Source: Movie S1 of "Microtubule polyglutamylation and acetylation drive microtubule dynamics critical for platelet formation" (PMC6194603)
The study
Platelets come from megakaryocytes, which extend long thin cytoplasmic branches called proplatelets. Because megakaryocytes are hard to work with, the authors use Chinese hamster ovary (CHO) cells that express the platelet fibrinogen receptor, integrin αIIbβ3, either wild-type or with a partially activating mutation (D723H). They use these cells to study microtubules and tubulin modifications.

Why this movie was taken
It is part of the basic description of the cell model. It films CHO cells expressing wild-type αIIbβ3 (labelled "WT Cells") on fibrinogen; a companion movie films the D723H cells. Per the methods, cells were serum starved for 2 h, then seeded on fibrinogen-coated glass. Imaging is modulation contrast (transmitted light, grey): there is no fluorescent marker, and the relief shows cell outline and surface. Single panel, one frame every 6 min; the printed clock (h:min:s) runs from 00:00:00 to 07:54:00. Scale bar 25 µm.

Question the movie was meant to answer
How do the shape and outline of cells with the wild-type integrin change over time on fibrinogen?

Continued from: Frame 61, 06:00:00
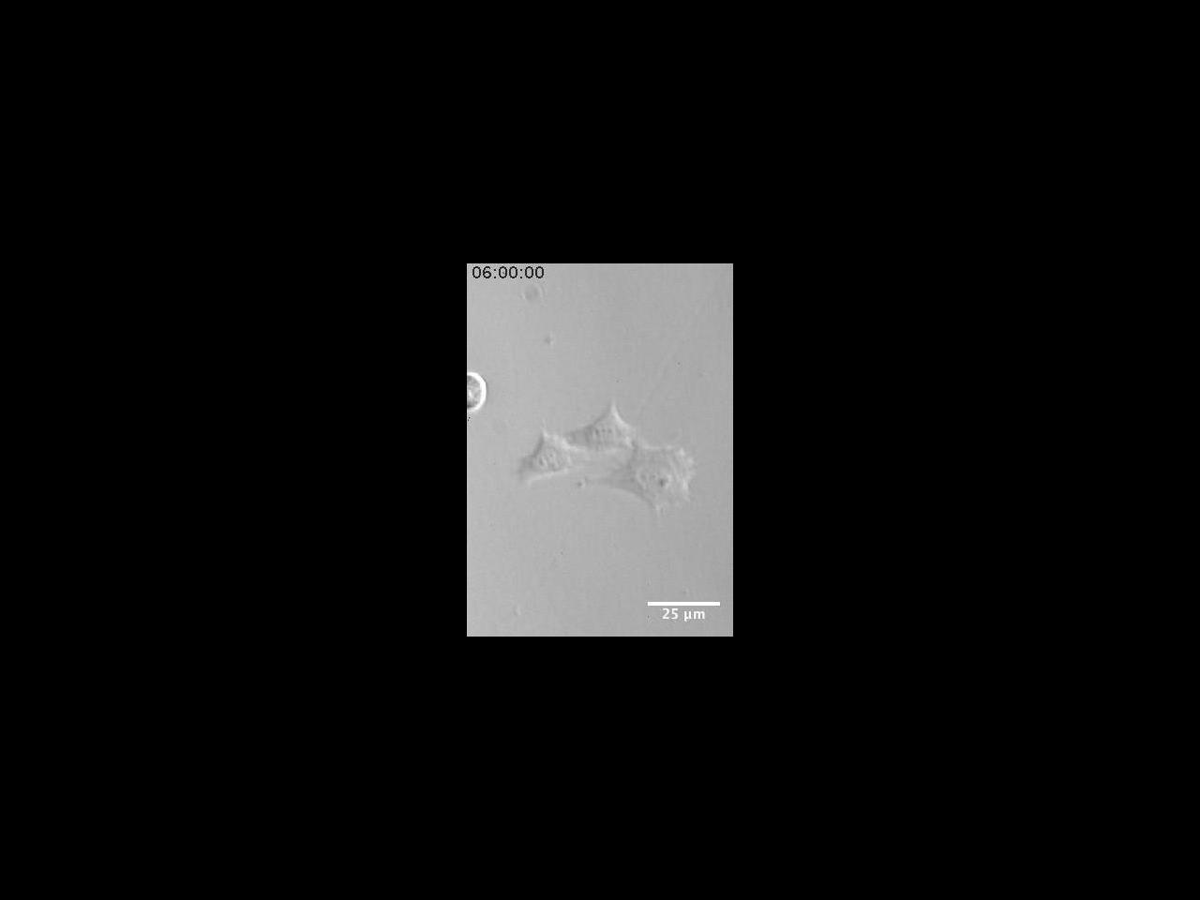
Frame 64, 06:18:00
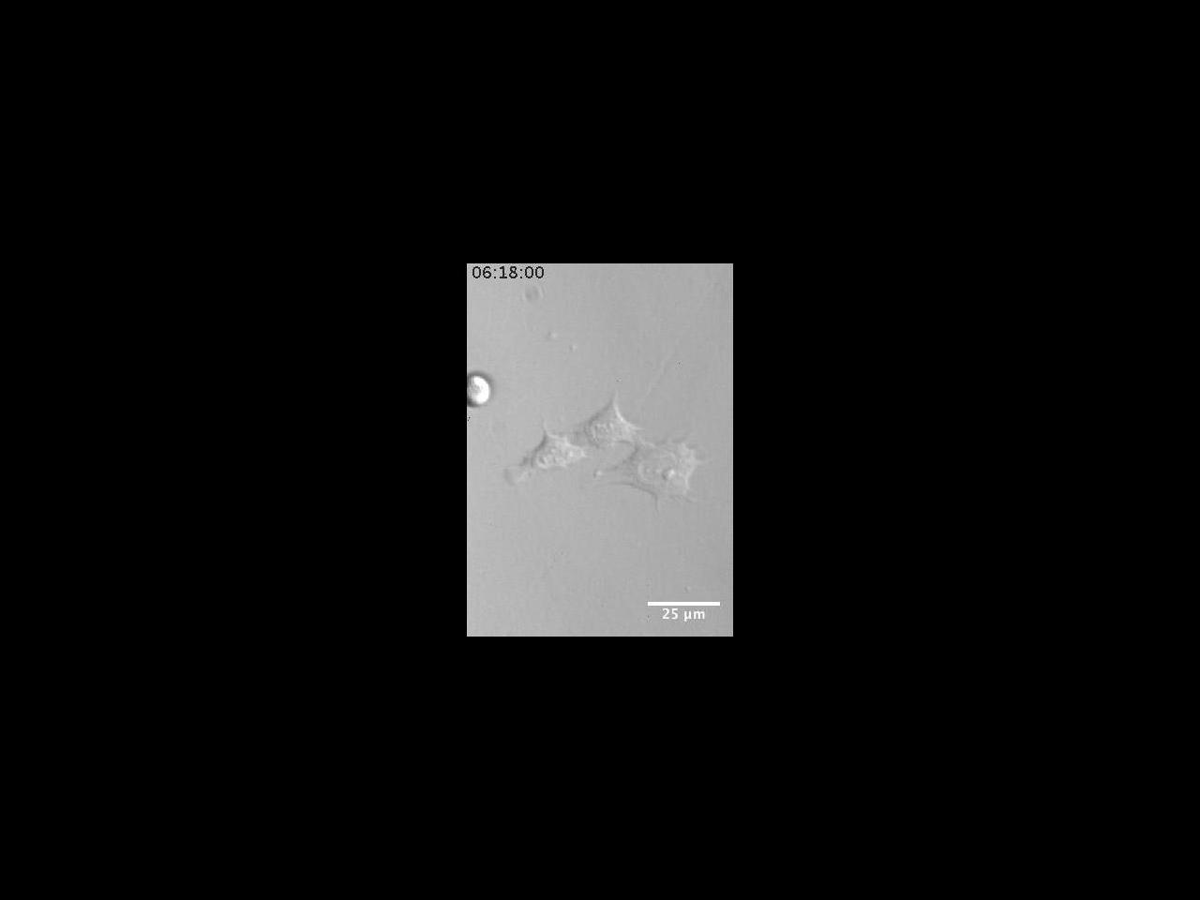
The sister draws in her corner toward the older cell and pushes out on her opposite, free side, again redistributing protrusion within one cell. Her inner corner shortens by about 3 µm between 06:06 and 06:12, and the streaks that spanned the gap at 06:00 are no longer visible, although the refocus after 06:00 contributes to that loss. A smooth, blunt lobe appears at her outer end by 06:12, about 4–5 µm beyond the old margin, then barely advances. Cortical pressure or actin could inflate such a thin lobe quickly; whether integrins will anchor it is still open.

The older cell draws in its rear tail: the bead near its tip moves about 4 µm closer to the nucleolus-like spot, as expected if myosin pulls in a loosened rear. Its spiky front hardly advances, so this is retraction rather than renewed migration. Sharper spikes after 06:00 partly reflect refocusing.

The upper daughter keeps her tip and the low wedge toward her sister, so both ends probably remain anchored.

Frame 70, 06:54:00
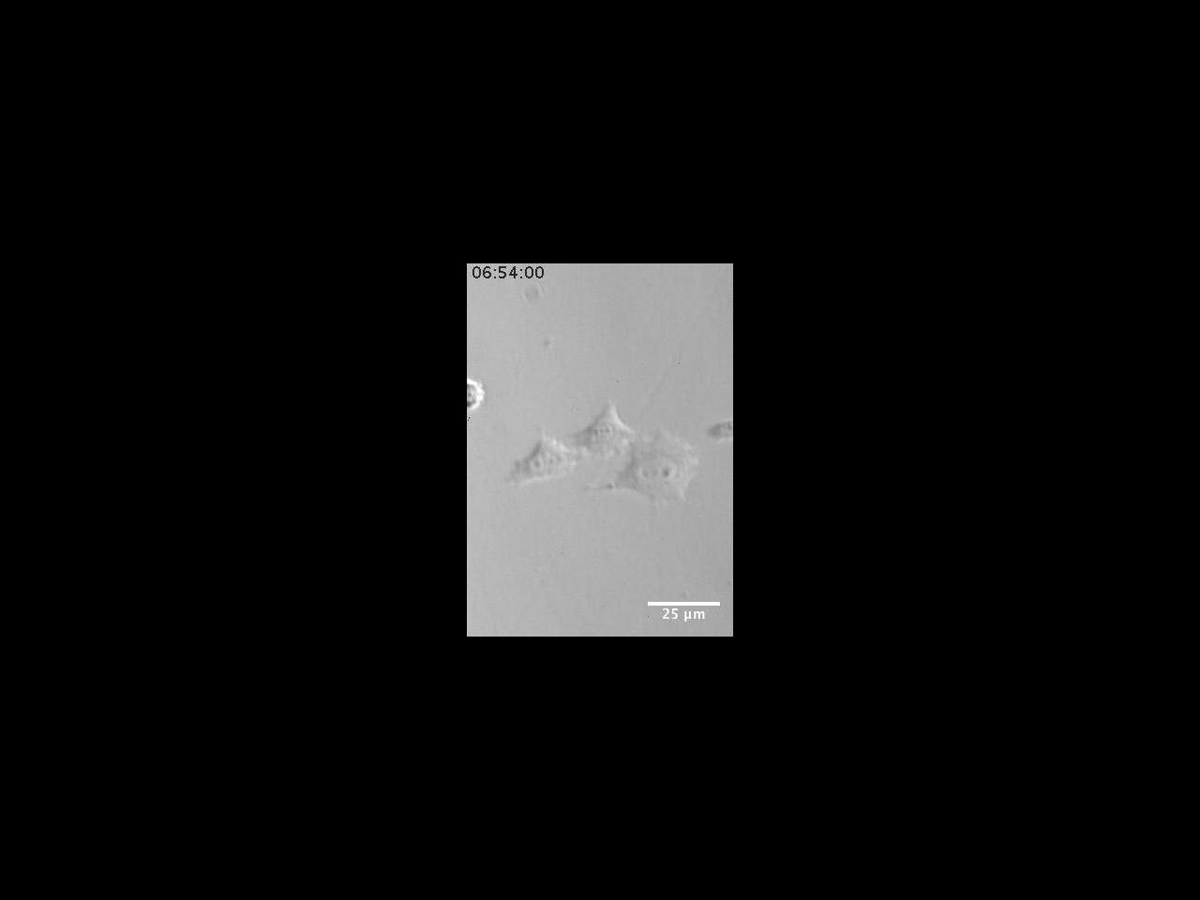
The sister partly consolidates her outer lobe, and the older cell pulls in its rear while turning toward the upper daughter. The sister's lobe and its narrow neck merge by about 06:42 into one tapered extension, even as the outer edge withdraws about 2 µm. Cytoplasm has probably filled a process with some integrin anchorage, though a firm hold is not shown.

The older cell's tail bead comes about 5 µm closer to its nucleolus-like spot, mostly after 06:36, leaving a thin thread outside, probably a retraction fibre. Meanwhile a low lamella rises into a corner beside the upper daughter, about 6 µm beyond the old margin by 06:48, and the spot shifts roughly 3–4 µm that way. Withdrawal at the rear and protrusion on another side therefore coincide, as in a cell re-aiming its actin-driven front, though the refocus and field shift at 06:54 limit precision.

The upper daughter's tip swells and gains about 3 µm by 06:30–06:36, then shrinks back; her lower margin becomes knobbly and comes close to her sister.

The round edge cell becomes strongly knobbly by 06:54. A second bright ball glimpsed around 06:36 permits division and re-spreading, but a large bleb fits too.

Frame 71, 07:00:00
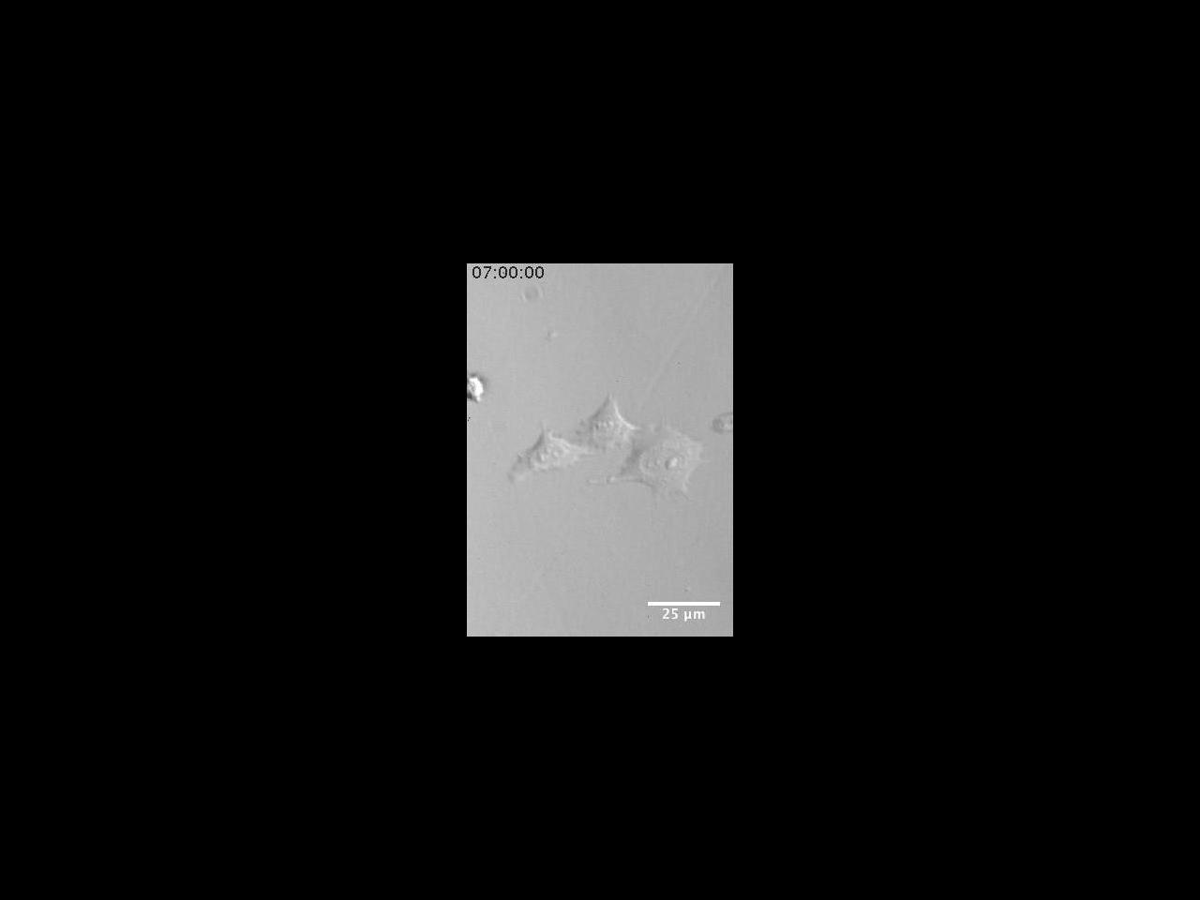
The three cells hold almost the same shape across these 6 min, and the rear retraction I described in the older cell pauses. A refocus with a field shift of about 2–3 µm makes the sister's inner point look longer and the upper daughter's wedge more ragged than at 06:54, but both edges lie within about 1–2 µm of where they were at 06:48 in similar focus. Neither a real advance nor a real withdrawal can be claimed there.

At the sister's other end, a smooth, low lobe is again distinct from the granular body, so I overstated its filling with cytoplasm. Its outer edge has held, consistent with integrin anchorage. The upper daughter keeps her tip.

The older cell's tail bead and outer thread hold their positions, suggesting residual adhesion at the rear, and its nucleolus-like spot stays in place apart from a brightening that is a focus effect.

The edge cell looks brighter partly for the same reason. It may also be more compact, possibly contracting, though much is hidden. Division remains unproven.

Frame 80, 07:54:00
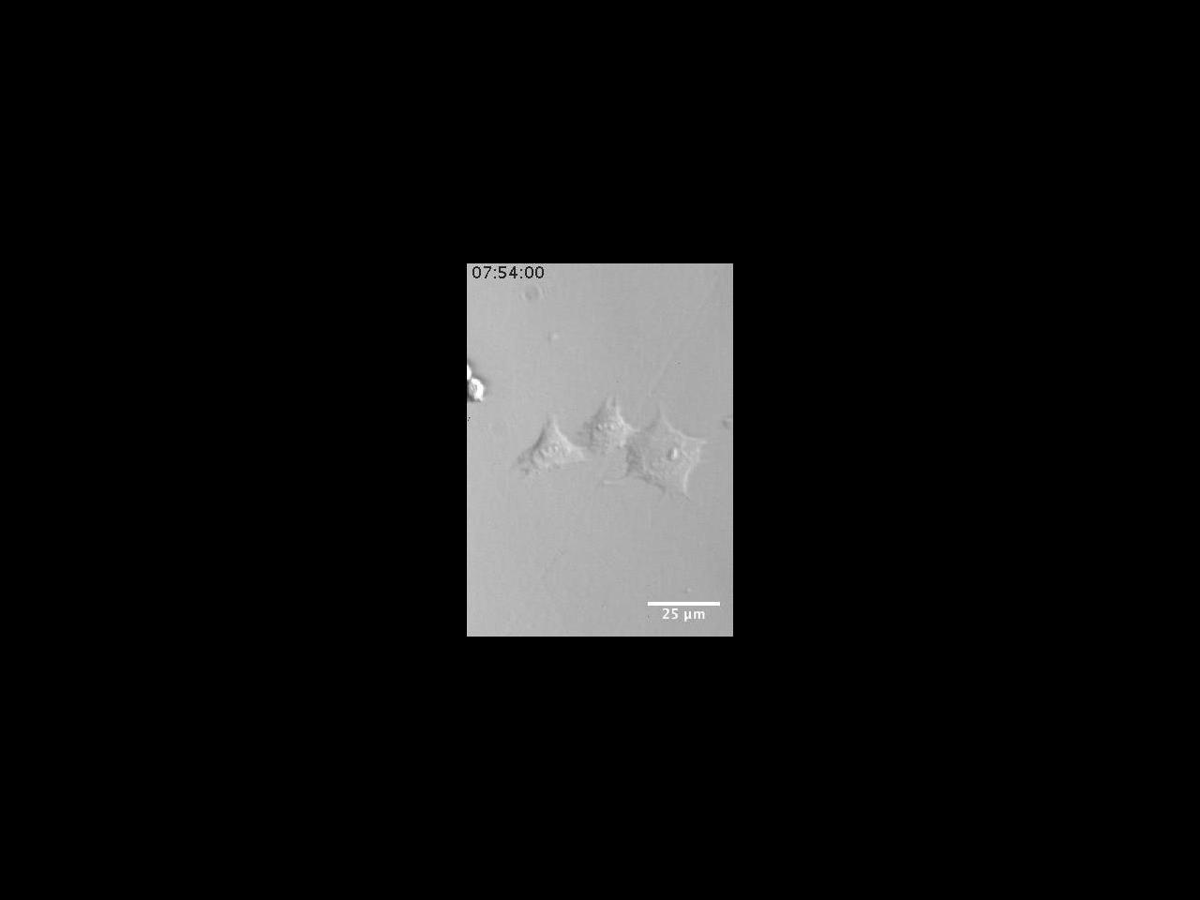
The older cell finishes withdrawing its tail and continues its turn toward a new front. A spike rises from its corner beside the upper daughter by 07:12 and becomes a broad-based corner, ending roughly 6 µm beyond the margin at 07:00. The tail's bead closes on the body from 07:18, and bead and shaft disappear between 07:24 and 07:36, leaving a thin, curved thread, probably a retraction fibre. The nucleolus-like spot ends about 4 µm nearer the new corner, supporting the turn I suggested earlier. Concave edges between its corners fit contractility opposed by separate anchorages.

The sister's outer lobe turns ragged and draws in about 3 µm, so its anchorage did not last. Her upper thread thickens into a tapered arm by 07:12 as she becomes triangular. The upper daughter's tip forks into two short spikes.

At the edge, a second bright body persists from 07:24, favouring another cell over a bleb; its origin is hidden.

These wild-type cells therefore end flattened and angular, having exchanged short arms without building branched, proplatelet-like extensions.

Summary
Cell shape here reflects a balance: actin pushes the membrane out, integrins (including αIIbβ3) probably anchor it to fibrinogen, and actomyosin pulls it back. Microtubules probably support longer arms. None of these molecules is labelled, so their roles are inferred.

Two compact, touching cells began with blebbing or ruffling margins and spread slowly. One pulled in its rim by 00:54, was a sphere by 01:18 and had divided by 01:24; its daughters re-spread through another blebby phase and tapered from about 02:12–02:36. One daughter's arm brought her to about 34 µm long by 03:00, then her body moved into it. The older cell extended an arm only from 03:06, shifted away from the daughters by 04:30, broadened its front by 05:00 and then stalled. From 05:24, all three repeatedly exchanged extensions. From about 06:18 the older cell turned: its nucleolus-like spot shifted about 8 µm toward a new corner beside the upper daughter, while its tail was withdrawn by 07:36. By 07:54 all three were flat and angular, without a lasting front.

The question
Wild-type cells go from rounded, knobbly bodies (00:00) to low, flattened cells (02:18–02:24), then to tapered or polygonal ones with concave edges (03:00, 06:00, 07:54). They put out arms, small fans and spikes, but these are mostly temporary. No cell spans more than roughly 45 µm, and none becomes a branched, beaded, proplatelet-like process.

The movie answers the descriptive question clearly for these three cells, but only partly for the population: it follows one small group, two of them sisters, and a division resets their spreading. In the companion D723H movie, several cells already taper by 00:30 and one grows to roughly 120 µm, with long arms that persist. That contrast fits a role for integrin activation, but with one field per genotype, different crowding and unknown seeding delays it does not establish a difference. Nor can this movie show that αIIbβ3 causes these shapes, because it has no receptor-blocked or untransfected control.

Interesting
1. The daughters tapered within about 50–70 min of division, whereas the older cell stayed unpolarised until about 03:06. Inherited adhesions or post-mitotic signalling could speed polarisation, as could small cell size. Confidence is low, with one division and an unknown seeding delay. Comparing many newly divided and newly seeded cells, with paxillin labelled, would test this.

2. Growth at one end often accompanied withdrawal elsewhere in the same cell (the sister at 05:36 and 06:12, the older cell around 06:36–06:48). Protrusions may compete for actin, adhesion or membrane tension. I am fairly confident of the pattern, but not of its cause. Faster imaging of actin and microtubules, with local Rac activation or mild myosin inhibition, could separate these.

3. Contacts between cells had mixed outcomes: the upper daughter's corner touched her sister at 04:12 and soon drew back, yet she met the older cell at 04:48 without obvious recoil. Contact repulsion may be weak or local, or cells may follow matrix or membrane left on the glass. Confidence is low. Tracking many collisions and staining retraction fibres and deposited fibronectin would help.

